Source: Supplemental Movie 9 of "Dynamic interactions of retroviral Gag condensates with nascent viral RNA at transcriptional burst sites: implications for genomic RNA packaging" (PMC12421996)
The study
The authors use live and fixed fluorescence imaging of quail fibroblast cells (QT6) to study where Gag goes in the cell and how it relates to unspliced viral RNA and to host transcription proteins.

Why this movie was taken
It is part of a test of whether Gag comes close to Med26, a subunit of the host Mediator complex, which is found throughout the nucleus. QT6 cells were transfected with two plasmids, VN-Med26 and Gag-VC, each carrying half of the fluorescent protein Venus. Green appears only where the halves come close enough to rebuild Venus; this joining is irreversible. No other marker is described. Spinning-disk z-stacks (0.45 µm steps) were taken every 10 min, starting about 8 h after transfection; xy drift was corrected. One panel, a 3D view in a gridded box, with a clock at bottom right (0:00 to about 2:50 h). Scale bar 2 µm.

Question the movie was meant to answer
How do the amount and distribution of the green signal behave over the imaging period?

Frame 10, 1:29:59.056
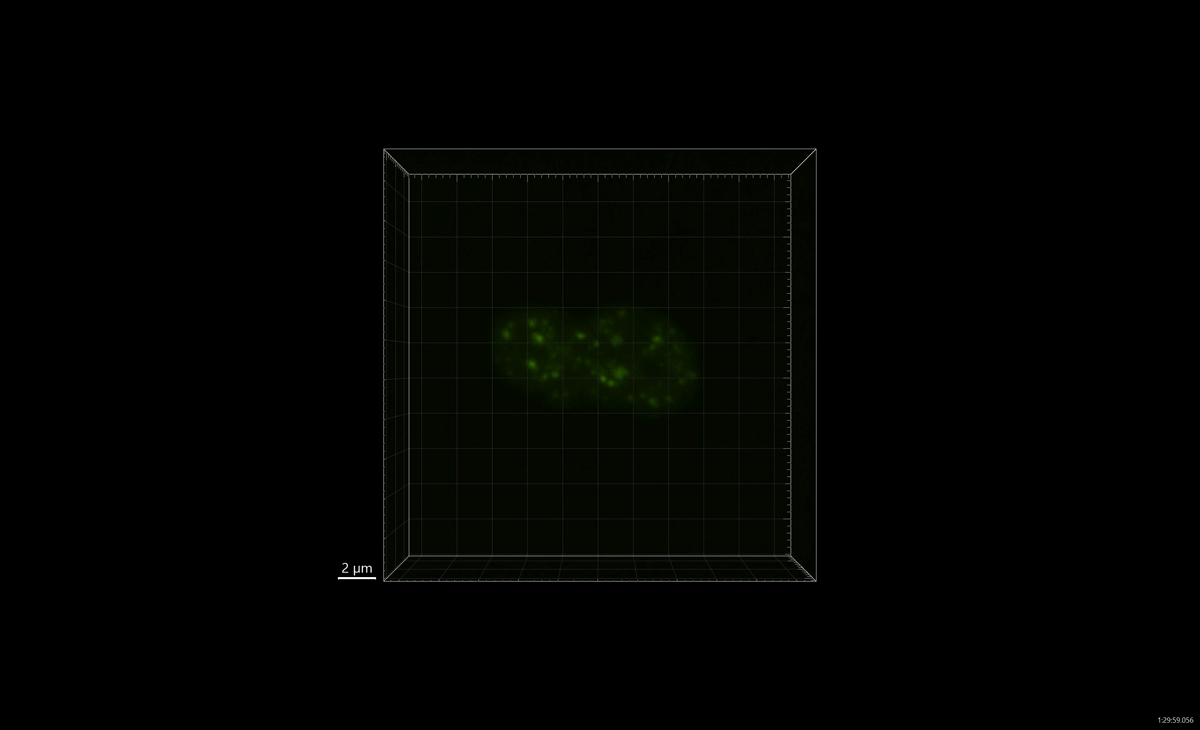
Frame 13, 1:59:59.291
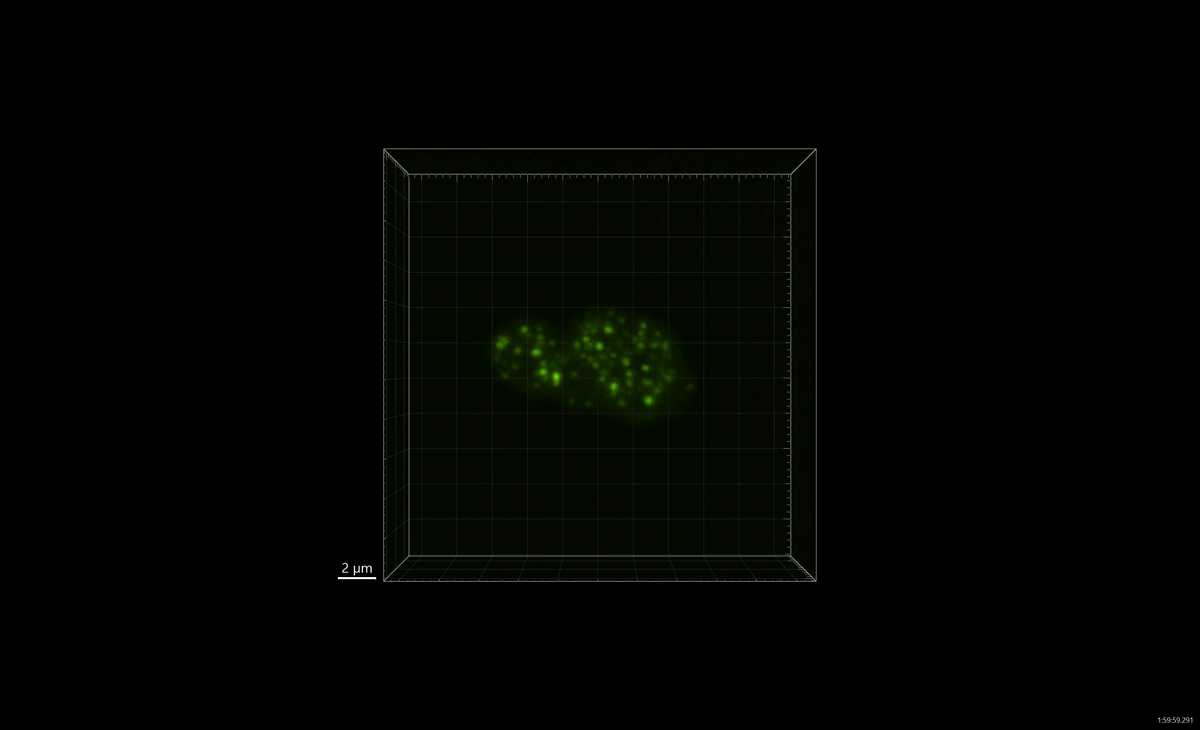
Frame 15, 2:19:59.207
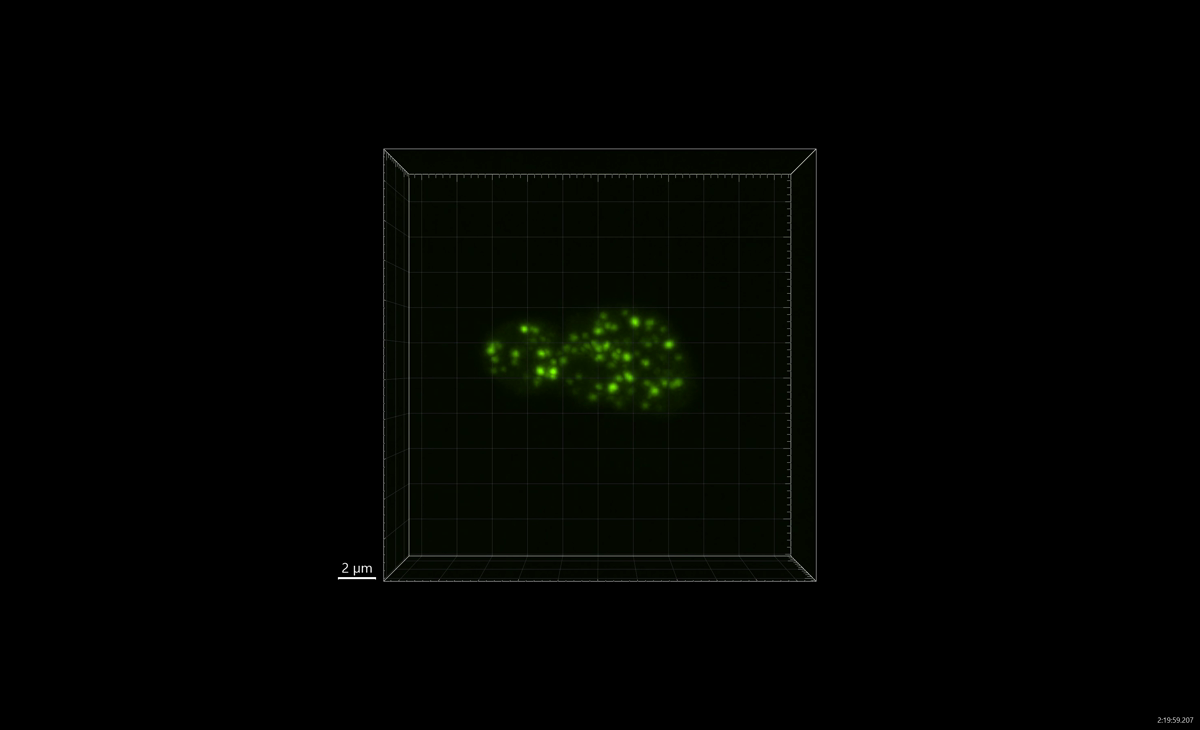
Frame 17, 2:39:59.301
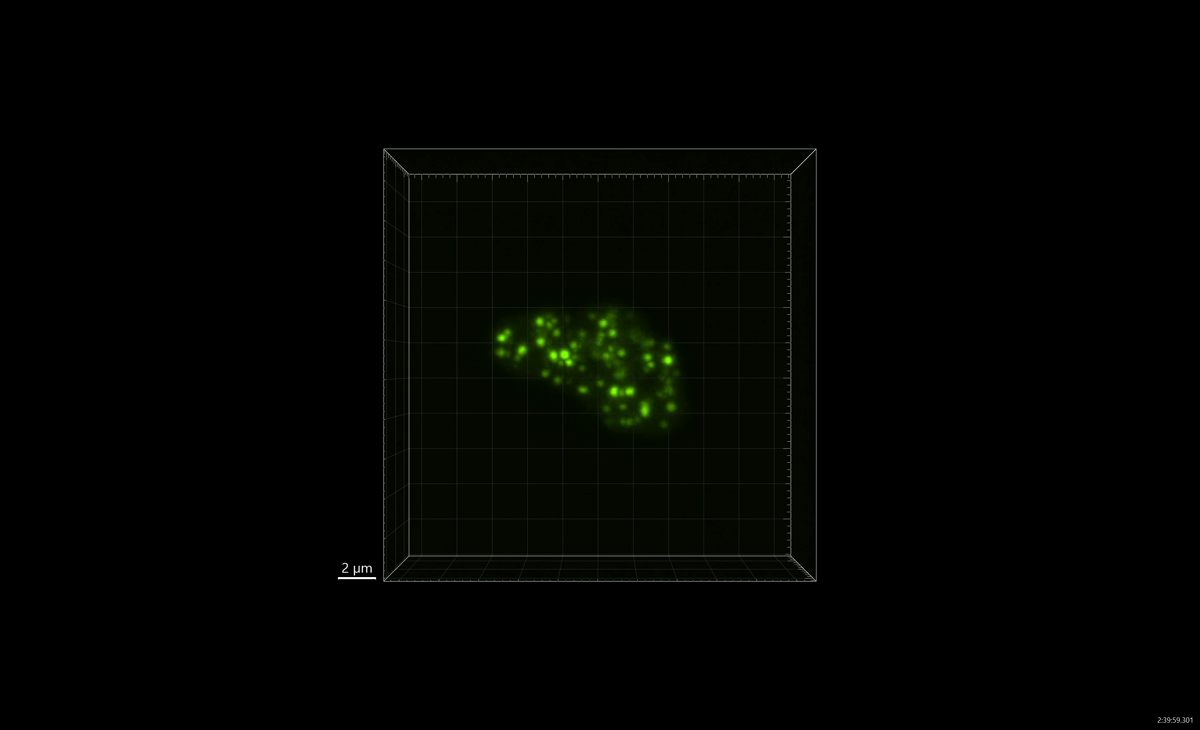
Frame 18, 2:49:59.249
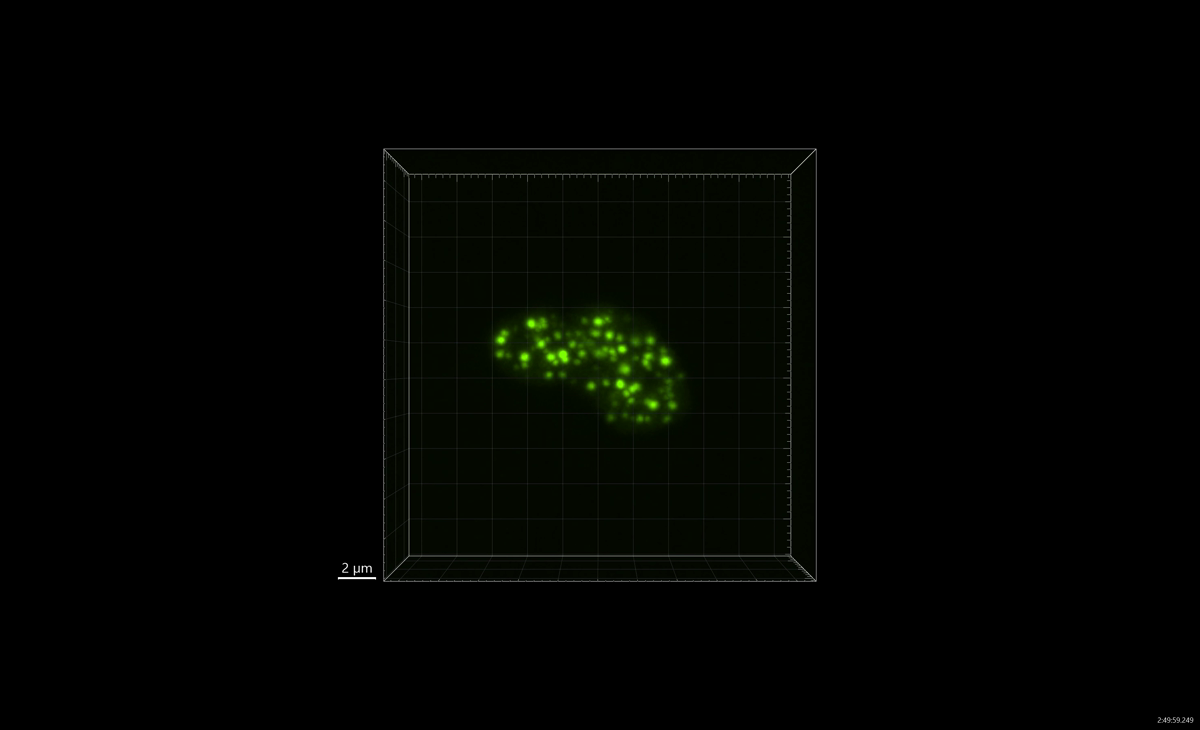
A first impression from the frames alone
A nearly fixed set of foci brightens with little new formation, coarsening or widening. Seen: from about 1:40 the number of separable foci stays near 60 to 65 (notes) while they become much brighter. The brightest stay near 0.5 µm wide, and dim foci survive beside bright ones. Established: freely fusing liquid droplets fed with more material normally grow in volume, merge or ripen, with roughly constant internal density. Inference: the nucleus may offer a limited set of pre-existing sites (Mediator clusters, active chromatin or RNA scaffolds) that become loaded with Gag. Alternatives are growth below the diffraction limit, Venus maturing in place, or crowding that hides new foci.

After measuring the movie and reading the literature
Viral protein spots brighten and slightly widen
In one cell nucleus, about 50 to 65 spots where a viral protein meets a host gene-control protein got several times brighter over 70 minutes while their count stayed level, but they also widened slightly, by about what ordinary droplet growth could give.

The tests that would decide the mechanism cannot be run here: Med26 is not imaged without Gag, raw stacks and a measured blur are missing, and there is one cell in one rendered movie (1 of 1).

In that nucleus, rebuilt Venus, marking where Gag and Med26 come together, goes from faint patches to compact foci. The first reader saw a nearly fixed set of foci brightening from about 1:40 without multiplying or widening.

The level count is real: 52-65 foci in frames 11-18 at a low absolute threshold, 48-61 at a relative one. Dimming the last frame to the level of frame 11 barely changes its count. Overlap can hide moderate births. Brightening is real: isolated foci gain about threefold, the ten brightest about fivefold, while the diffuse signal more than doubles.

Two parts fail. It cannot be called the same set: only 28-39 of about 55 foci link across a 10-minute step, against 13-17 by chance. And the width is not fixed: it rises from 0.335 um (frames 11-13) to 0.374 um (frames 16-18), permutation p = 0.004 with repeated foci counted, and dimming the last frame does not remove the difference. Single-frame intervals overlap.

Volume goes as the cube of diameter, so a three- to fivefold gain needs little widening near the resolution limit. Constant-density spheres rendered with a 0.30-0.32 um blur bracket the observed widths; the narrowest foci, 0.29-0.30 um, put the blur near or below the lower end. A sharper blur, 0.24-0.27 um, would require some densification, which counts against pure growth. So the data do not exclude ordinary droplet growth, and pre-existing sites have no direct support. VN-Med26 alone is dark (Fig S3), so this assay cannot show sites before Gag arrives.

The paper says the foci increase in number and size and fuse often, without quantification in the passages read. Number rises during formation, not after 1:40. Size does rise, by 12-19% in width, though area above a fixed grey level grows about thirtyfold and exaggerates it. Of two fusion examples in Fig S4, one could be matched to the movie; it reaches contact but is still resolved as two in the last frame.

The nearest opened paper already shows nuclear condensates whose number plateaus while size grows slowly; DNA-bound puncta fuse rarely, and simulations give density change at buffered size. What is left is a quantitative note on one Gag-Med26 nucleus, and a refinement of the paper's wording, not a new mechanism.

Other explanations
1) Limited pre-existing sites (Mediator clusters, chromatin, RNA) loaded with Gag: 12%. For: level count; Gag lacking NC forms no foci with Med26 (Fig 10E), so nucleic acid binding matters. Against: no Med26-only or chromatin image; identity not trackable; the early texture is patchy; width rises. VN-Med26 alone is dark (Fig S3), so BiFC cannot reveal sites before Gag.
2) Densification with little growth: 13%. For: the authors saw one nuclear Gag focus brighten at unchanged area (Fig 1E); favoured if the blur is below 0.30 um. Against: strictly fixed width is disfavoured (p = 0.004).
3) Venus maturation or irreversible BiFC build-up on formed foci as sole cause: 10%; probable contributor, cannot be separated from recruitment here.
4) Count held by overlap in the 3D render with births and fusions balancing: not excluded, may accompany any of the above.
5) Display artefact (rescaled contrast, clipping): disfavoured; background steady at about 8 and few clipped pixels.

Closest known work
Nearest, PMC12254321 (opened, passages): light-induced nuclear condensates; number rises, then plateaus and slightly falls, with very slow size growth (exponent about 0.16, 0.11 after TSA). Same count plateau and weak size growth; differs in synthetic system and minutes scale. What is left as new: only that one Gag-Med26 BiFC nucleus follows this pattern over 70 min.
PMC12421996 (source, opened): same movie; claims more and larger foci and fusion; separately one Gag focus brightening at fixed area.
PMC7946874 (opened, passages): Hes/Groucho puncta in Ciona fuse rarely because they bind DNA; DNA-binding mutants fuse. Has the scaffold test missing here.
PMC9300671 (opened, passages): simulations where chromatin-dependent droplets change density rather than size with protein amount, a theoretical version of the loading idea.
PMC11186191 (opened, passages): RSV Gag-Med26 interaction by co-IP and colocalization; no dynamics in passages read.
PMC8613291 (abstract in search only): chromatin retards nucleolar coalescence.

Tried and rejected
Fits on all peaks with sloping background and a 7-px window gave FWHM near 0.30 um, all-focus median 0.30 to 0.33 and top 25 0.31 to 0.37; biased by crowding, so isolated foci with clipped pixels masked were used. First nuclear mask too large in early frames, fixed in a check. One script failed. The analytic sphere model was replaced by rendered spheres fitted with a Gaussian, which predict wider foci at each blur except 0.32 um; constant density then needs a blur near 0.30-0.31 um. Tracking with raw, rigid and flow registration is too weak at 10 min. S1 and S8 viewed as possible controls; not comparable. Preprint not available.

